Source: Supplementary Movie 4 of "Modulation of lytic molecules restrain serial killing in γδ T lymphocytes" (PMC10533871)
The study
The authors film human Vγ9Vδ2 T cells interacting with tumour cells in microwells, to learn which killing mechanisms they use and with what timing.

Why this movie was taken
It tests one purified lytic molecule on the target cells. Recombinant granulysin was added to A498 human kidney carcinoma cells (A498-GBDR); no T cells are mentioned for this movie. The label reads "15 µm Granulysin", presumably 15 µM. The cells stably express a two-part reporter: GFP (green), released by caspase-8 cleavage, and mCherry (red), released by granzyme B cleavage. At steady state both are in the cytosol and excluded from the nucleus; a cleaved part can enter the nucleus. Left panel: greyscale, probably transmitted light. Right panel: green and red fluorescence of the same well. The printed clock runs from 00:00:00 to 10:00:00, presumably hours:minutes:seconds. The paper's microwell assays were imaged every 3 min with a 10x objective; the interval, well size and scale are not stated for this movie.

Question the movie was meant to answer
What, if anything, happens to the shape of the cells and to the amount and location of the reporter signals over time with granulysin present?

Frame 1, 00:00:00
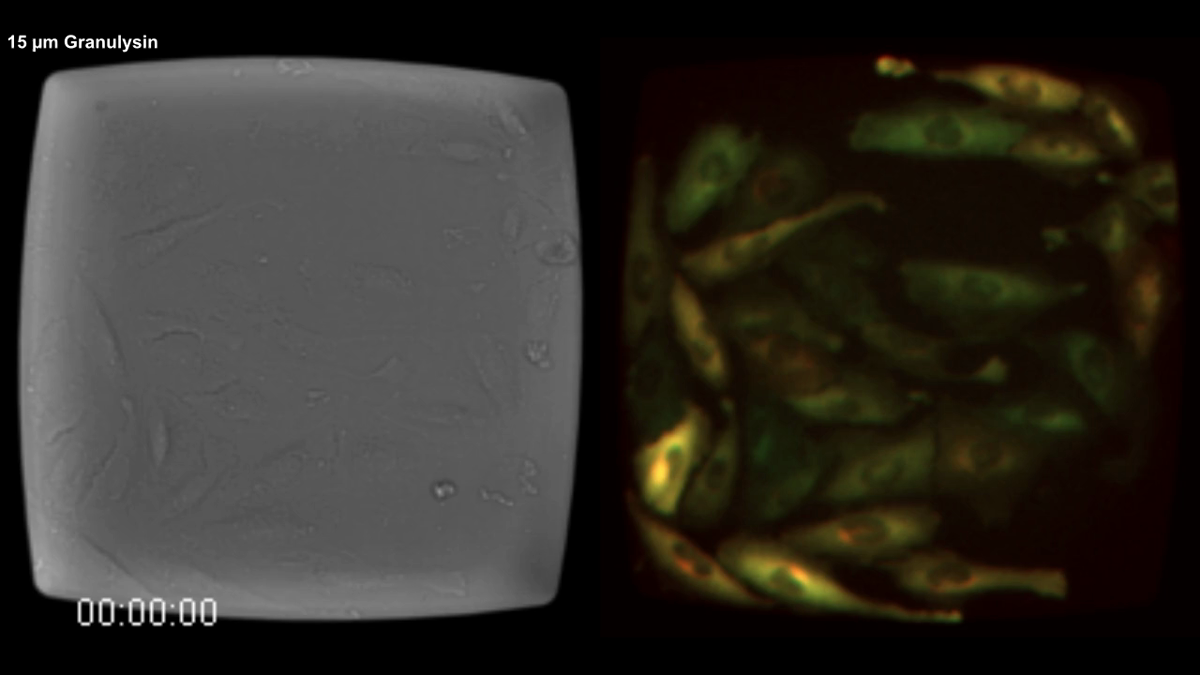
These A498 kidney carcinoma cells are alone with granulysin, a small, positively charged protein that γδ T cells store in their lytic granules alongside perforin and granzymes. In other systems, granulysin binds negatively charged membranes and disrupts them. It acts best on microbes, whose membranes lack cholesterol, and harms mammalian cells mainly at micromolar doses, through membrane leakage, calcium entry and mitochondrial damage. Without T cells to supply granzyme B or death ligands, the experiment asks what granulysin does by itself. Caspase-8 activity would free GFP to enter nuclei, granzyme B-like cleavage would free mCherry, and a ruptured plasma membrane should let both leak out.

At the start, the cells look healthy: most are flat, spread or spindle-shaped and barely visible in transmitted light, as expected of thin, well-attached cells. Their nuclei stand out as darker ovals within the labelled cytosol, so the reporter appears largely uncleaved and the membranes are holding it in. Brightness and GFP-to-mCherry balance vary between cells, probably reflecting expression differences. Several have mCherry-rich patches beside the nucleus, possibly reporter in lysosomes, where mCherry outlasts GFP. A few compact, refractile bodies are probably cells already rounded or dead, so they cannot be credited to granulysin.

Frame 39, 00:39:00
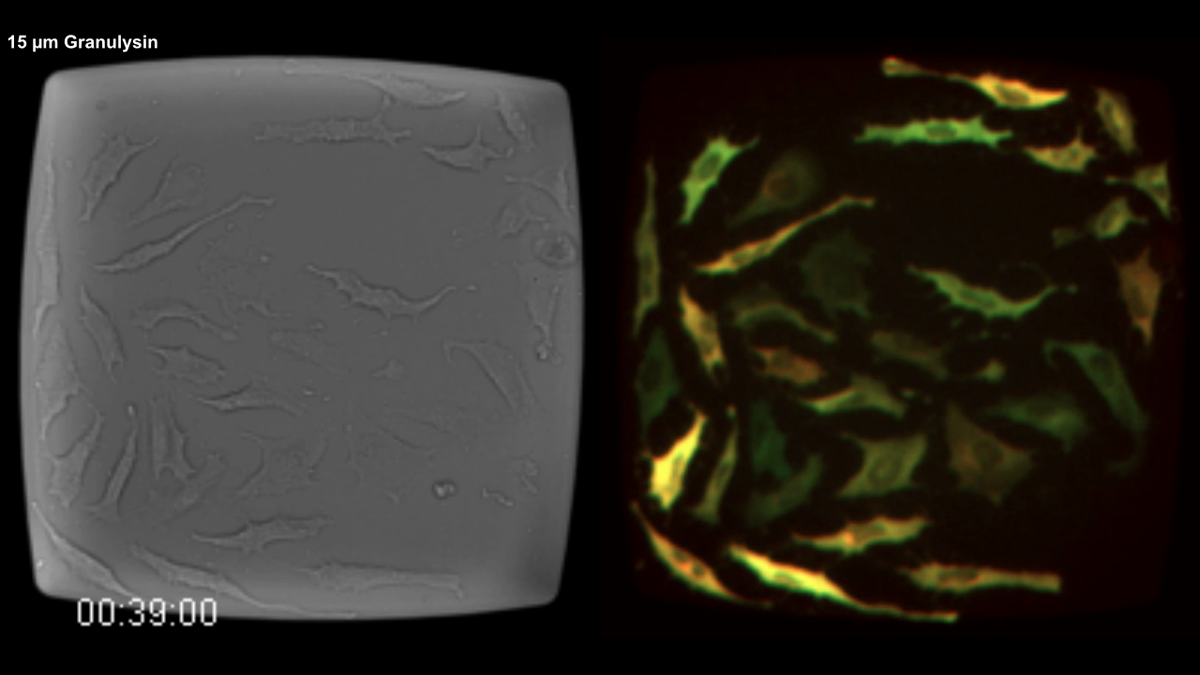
Nearly all the cells are pulling in their margins and getting thicker, within minutes and well before any sign of rupture. Edges draw inward from about 12 minutes and keep retracting to 39 minutes. Spread cells become narrow or star-shaped, with concave sides between spikes that are probably retraction fibres or adhesions still holding, and gaps open between neighbours. The thicker bodies now refract enough light to stand out in the transmitted view.

GFP and mCherry both brighten as the footprints shrink, most simply because the same reporter is packed into a smaller, thicker area, perhaps helped by better focus. Their retention argues against large membrane holes, though small ions could still pass. Where nuclei can be resolved they remain darker than the cytosol, so there is no clear caspase-8 or granzyme B-like cleavage.

Granulysin may be driving calcium-triggered actomyosin contraction, or potassium loss and shrinkage. Without a vehicle control, hyperosmotic buffer could also contribute.

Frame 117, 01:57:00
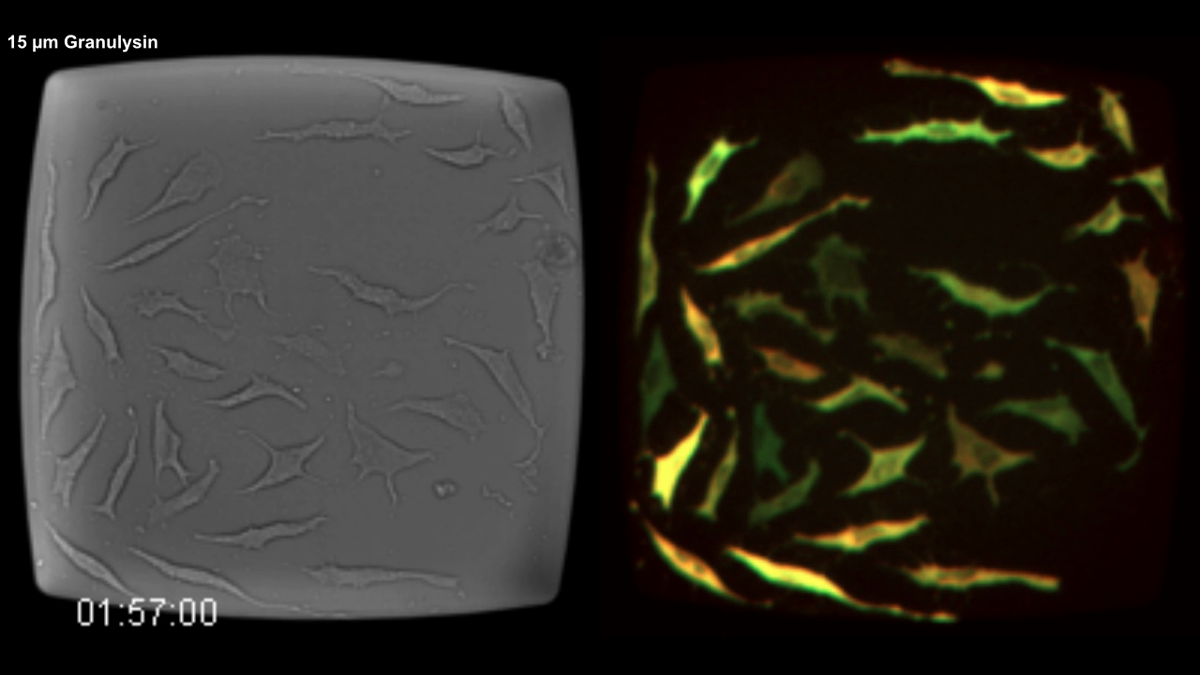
The cells keep contracting, but the response slows into an almost motionless, shrunken state. The broader, flatter cells catch up with their neighbours: a dim cell in the upper centre and the polygonal cells lower down draw their margins in between fixed points, becoming star-shaped. Most of this is done by about 01:15, with only slow narrowing afterwards. Because the tips stay put while the sides cave in, some adhesions must still hold, and small fluorescent specks near some cells are probably membrane-wrapped cytoplasm left along retraction fibres.

No cell clearly re-spreads or crawls into the newly open space, suggesting that actin-driven protrusion is suppressed, perhaps by disturbed ions or low ATP. A brief osmotic shock followed by recovery now fits less well.

Both GFP and mCherry stay inside, so there is still no sign of gross rupture, nor clear blebbing. Almost all resolvable nuclei still exclude both proteins, but the central spindle cell is the exception: between about 01:48 and 01:57 its dark nucleus loses contrast in GFP and mCherry alike, although its total signal and outline hold. This looks like a first failure to keep cytosolic protein out of the nucleus, rather than the release of one protein by one protease.

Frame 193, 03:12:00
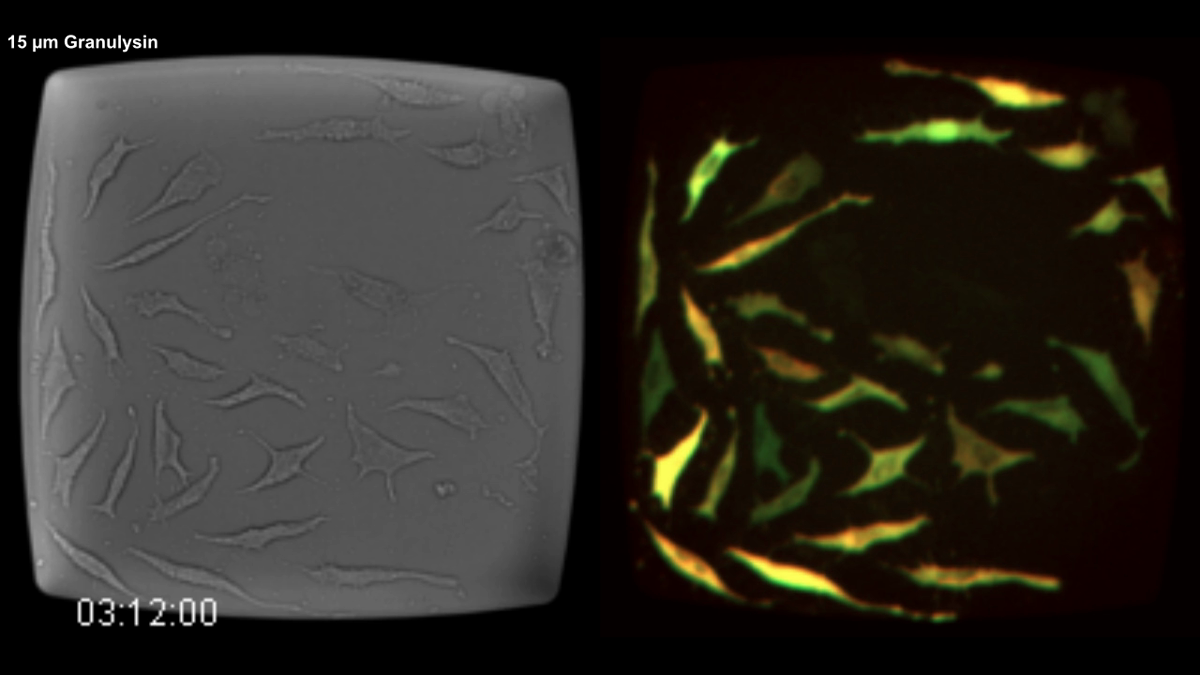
The cells now lose the barrier around the nucleus, and then, each on its own schedule, the plasma membrane. About ten nuclei fill in this interval while the cells still hold their reporter. The central spindle cell, already filling, is complete by about 02:09; its outline turns ragged, its signal fades by 02:48 and is nearly gone by 03:00. The dim star-shaped cell fills next and empties between 03:00 and 03:12. Another at the upper right fills near 02:24 and empties in that window, with pale balloons beside it. Losing both proteins while a granular remnant stays attached indicates plasma-membrane rupture, not bleaching or detachment.

GFP and mCherry enter each nucleus together, within about one 3-minute step. This is so even in the GFP-rich spindle cell near the top, whose nucleus fills between 02:39 and 03:00 until it outshines the cytosol. The two are separate proteins with different cut sites, and in the same paper's T-cell movies caspase-8 sends in mainly GFP and granzyme B mainly mCherry. Joint entry without T cells therefore argues against either protease alone and fits a ruptured or leaky nuclear envelope. Failing nuclear export, which needs an energy-dependent RanGTP gradient [PMC4810119], or a protease cutting both linkers, is also possible.

Most cells stay shrunken and unlysed, so rupture probably follows cumulative injury, crossing its threshold at different times.

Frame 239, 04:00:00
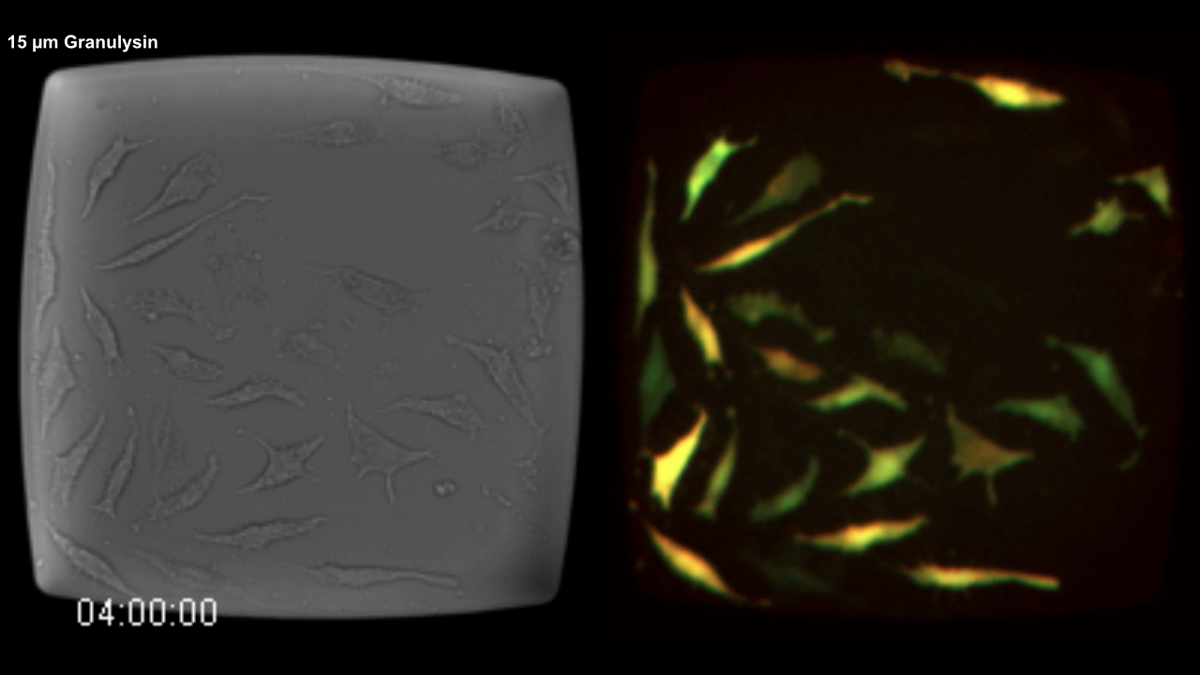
Nuclear filling becomes nearly universal: about seventeen more cells admit GFP and mCherry together in this interval, mostly between 03:15 and 03:57, so almost every resolvable nucleus now holds both proteins. The star-shaped cell's dark nucleus fills by about 03:36 and then outshines its cytosol, while its outline and total signal hold. The nuclear barrier therefore fails in still-sealed cells. Entry of both proteins again fits a leaking nuclear envelope or failed export better than caspase-8 acting on GFP alone.

Lysis spreads too, and several cells swell on the way. The bright spindle cell at the lower edge blebs along one side by 03:21. Its blebs first hold both proteins, so their membrane is still sealed, then enlarge and pale until the cell is almost empty by 03:51. Two cells on the right balloon by 03:30 and empty within minutes. Probably ions and water enter a leaky membrane faster than pumps can expel them, and weakened cortex bulges out before rupture.

The GFP-rich spindle cell, whose nucleus filled earlier, loses its signal between about 03:27 and 03:33 without obvious balloons, its nucleus fading last. A dim, GFP-rich cell at the lower left empties near 03:51 within one 3-minute step, while two dim central cells only begin to fade around 04:00.

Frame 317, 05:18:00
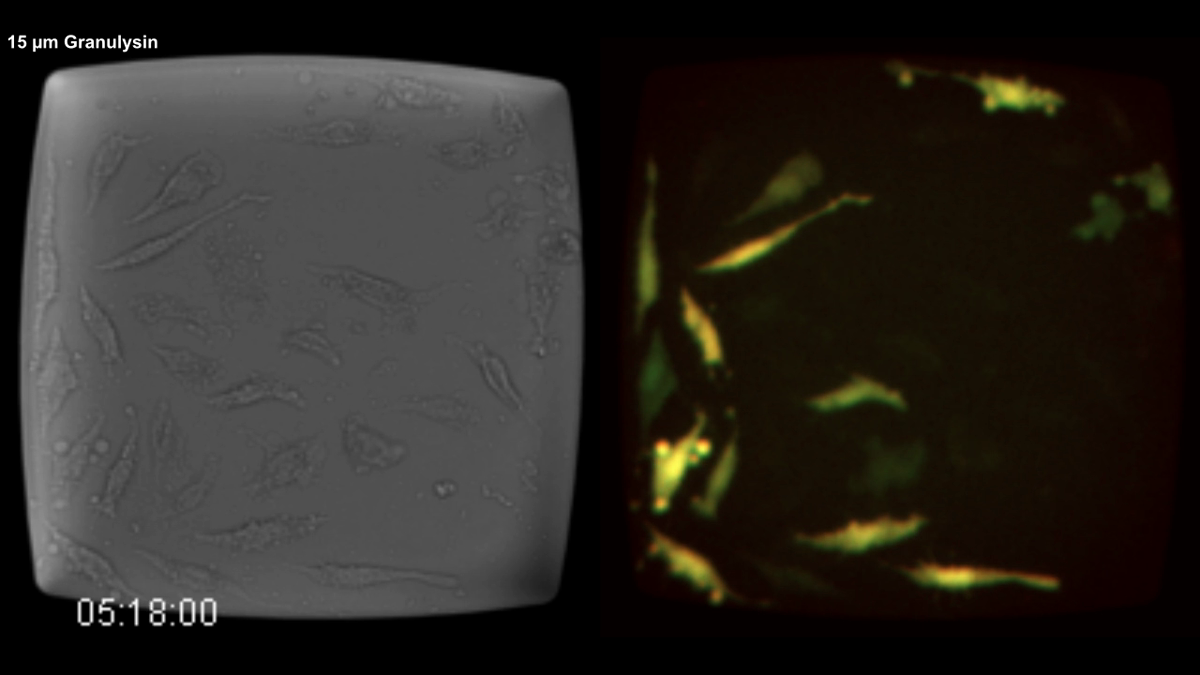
Lysis is now the dominant event: about 10 of the 23 cells still labelled at 04:00 empty in this interval, some with a ballooning phase and some without. The broad polygonal cell blebs by 04:24, swells and loses its anchored spikes by 04:51, is one rounded balloon at 05:06, and collapses to a granular remnant by 05:18. Its total reporter falls mostly while it swells, so its membrane probably leaks protein before the balloon gives way. By contrast, the GFP-rich cell at the upper left keeps its shape and strong signal until about 05:00, then empties within about one 3-minute step, suggesting abrupt permeabilization.

The star-shaped cell whose nucleus filled near 03:36 empties only between 05:06 and 05:18, so nuclear entry can precede lysis by over an hour.

Several emptying cells lose mCherry a few minutes before GFP; unequal leakage, autofluorescence or detection limits could explain this. The bright lower-left and upper-edge cells now bleb while still holding both proteins, so they probably come next.

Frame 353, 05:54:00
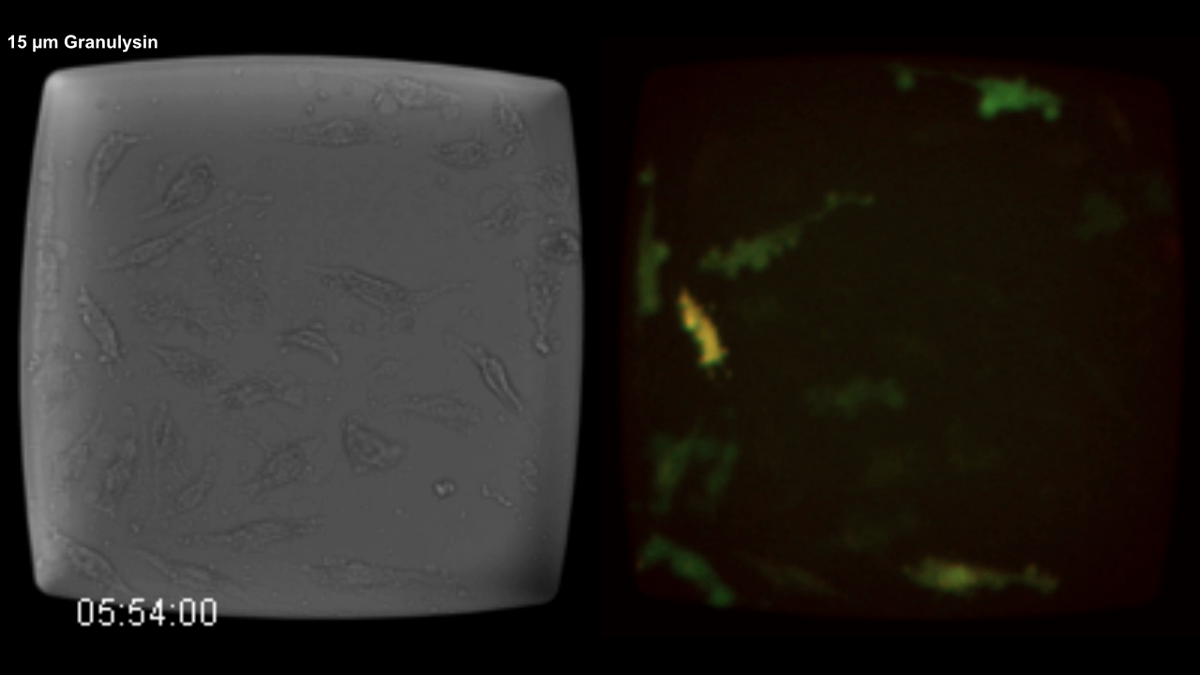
Lysis sweeps through nearly all the cells that still held reporter, leaving only the short spindle cell at the left clearly retaining both proteins. Its nearly steady signal under the same illumination argues against bleaching, though small bumps along its edge suggest that its cortex is weakening too. As expected, the blebbing lower-left and upper-edge cells now leak.

The long-tailed spindle cell turns knobbly by 05:36, then fades over about 18 minutes. The lower-central cell blebs and dims within 12. Free protein should escape a wide tear in seconds, so such gradual loss suggests small or partly obstructed lesions. The pear-shaped cell instead empties between 05:30 and 05:36, so lesion size or growth probably varies.

mCherry again fades first, most clearly in the upper-edge cell, where GFP reaches half its level about 20 minutes later. GFP and mCherry are separate proteins, so unequal binding or leakage could explain this, as could GFP brightening if an acidic cytosol equilibrates with medium; it does not show caspase-8 activity. Granular remnants stay attached.

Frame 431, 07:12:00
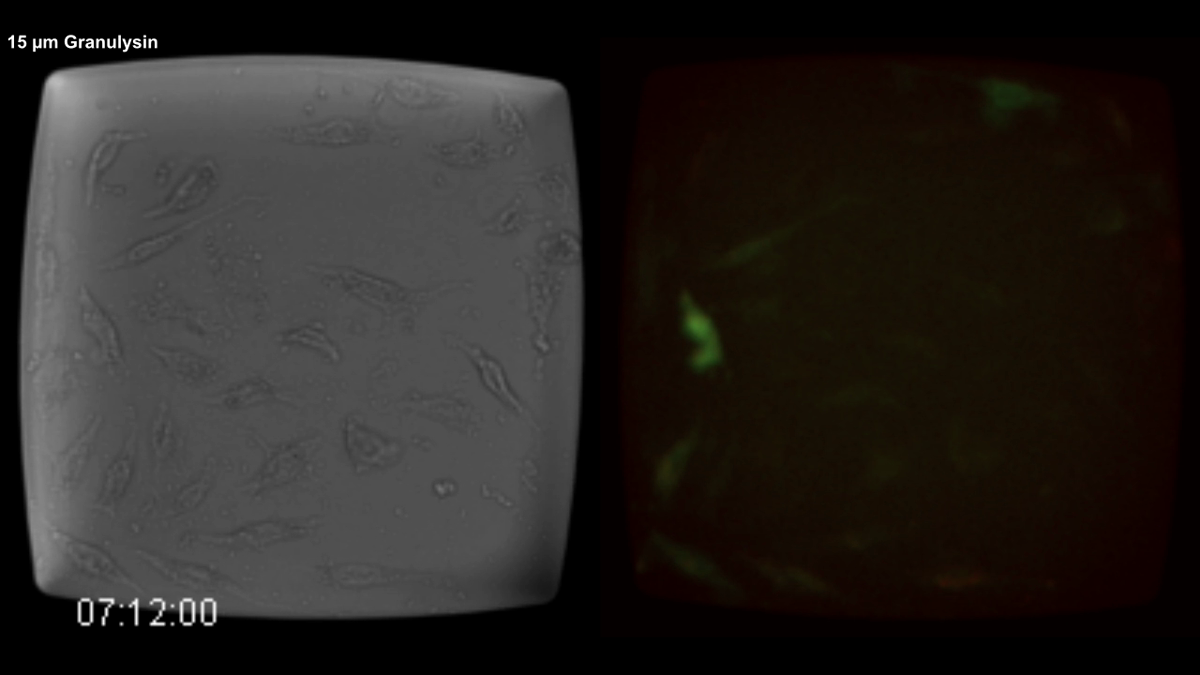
The last labelled cell, the short spindle at the left, now fails slowly, losing mCherry well before GFP. Its nucleus had already filled with both proteins hours earlier. Its mCherry is halved by about 06:36 and down to about a fifth by 07:12, when more than half of its GFP remains in a still-lobed body. The reporter is made as separate GFP and mCherry proteins, so different leak rates need no cleavage: unequal binding, aggregation or degradation could separate them. Acid-quenched GFP recovering as pH rises could also mask its loss. The order does not identify caspase-8.

Elsewhere, lysis is essentially complete: the leaking cells drop to faint residues by about 06:21 and then dim only slowly, although the upper-edge cell keeps some GFP. The lower-edge cell instead leaves an mCherry-rich residue, perhaps lysosomal, so mCherry is not always lost first.

The corpses stay attached with narrow, granular outlines and mostly without their earlier blebs, probably because the ruptured membrane no longer holds pressure while the cytoskeleton and adhesions persist.

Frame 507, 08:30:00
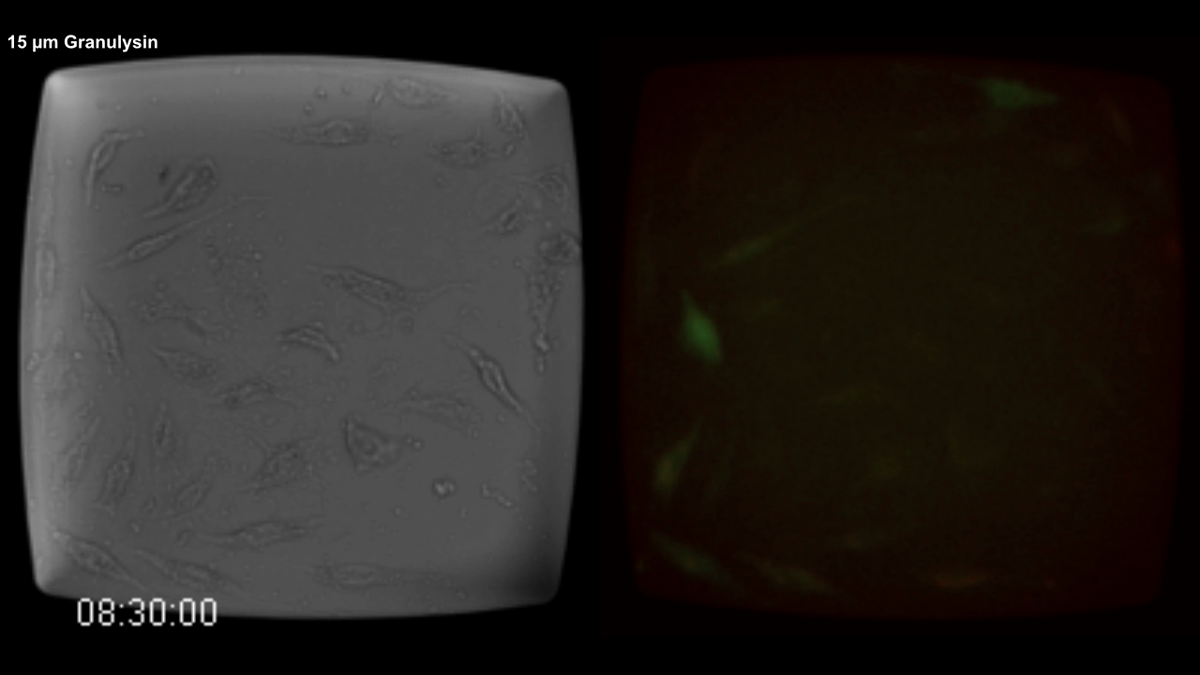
The last labelled cell, the short spindle at the left, finishes dying by slow leakage rather than by bursting. At 07:12 it is still lobed, with a little mCherry overlapping its GFP. The mCherry traces are nearly gone by about 07:27 to 07:39, the lobes merge into an even, tapered body by about 08:00, and GFP then fades gradually through 08:30 without a visible balloon, losing about half its 07:12 level. Its blebs have probably lost pressure and collapsed onto the cell, as in the earlier corpses.

The upper-edge corpse loses only about a fifth of its weak GFP over the same period, so bleaching alone is unlikely to explain the spindle's loss. A lasting remainder suggests GFP trapped or stuck in coagulated cytoplasm, or green autofluorescence of dead cells, rather than continuing caspase-8 activity.

The other corpses stay attached and unchanged. None re-spreads or regains reporter, so the damage looks irreversible.

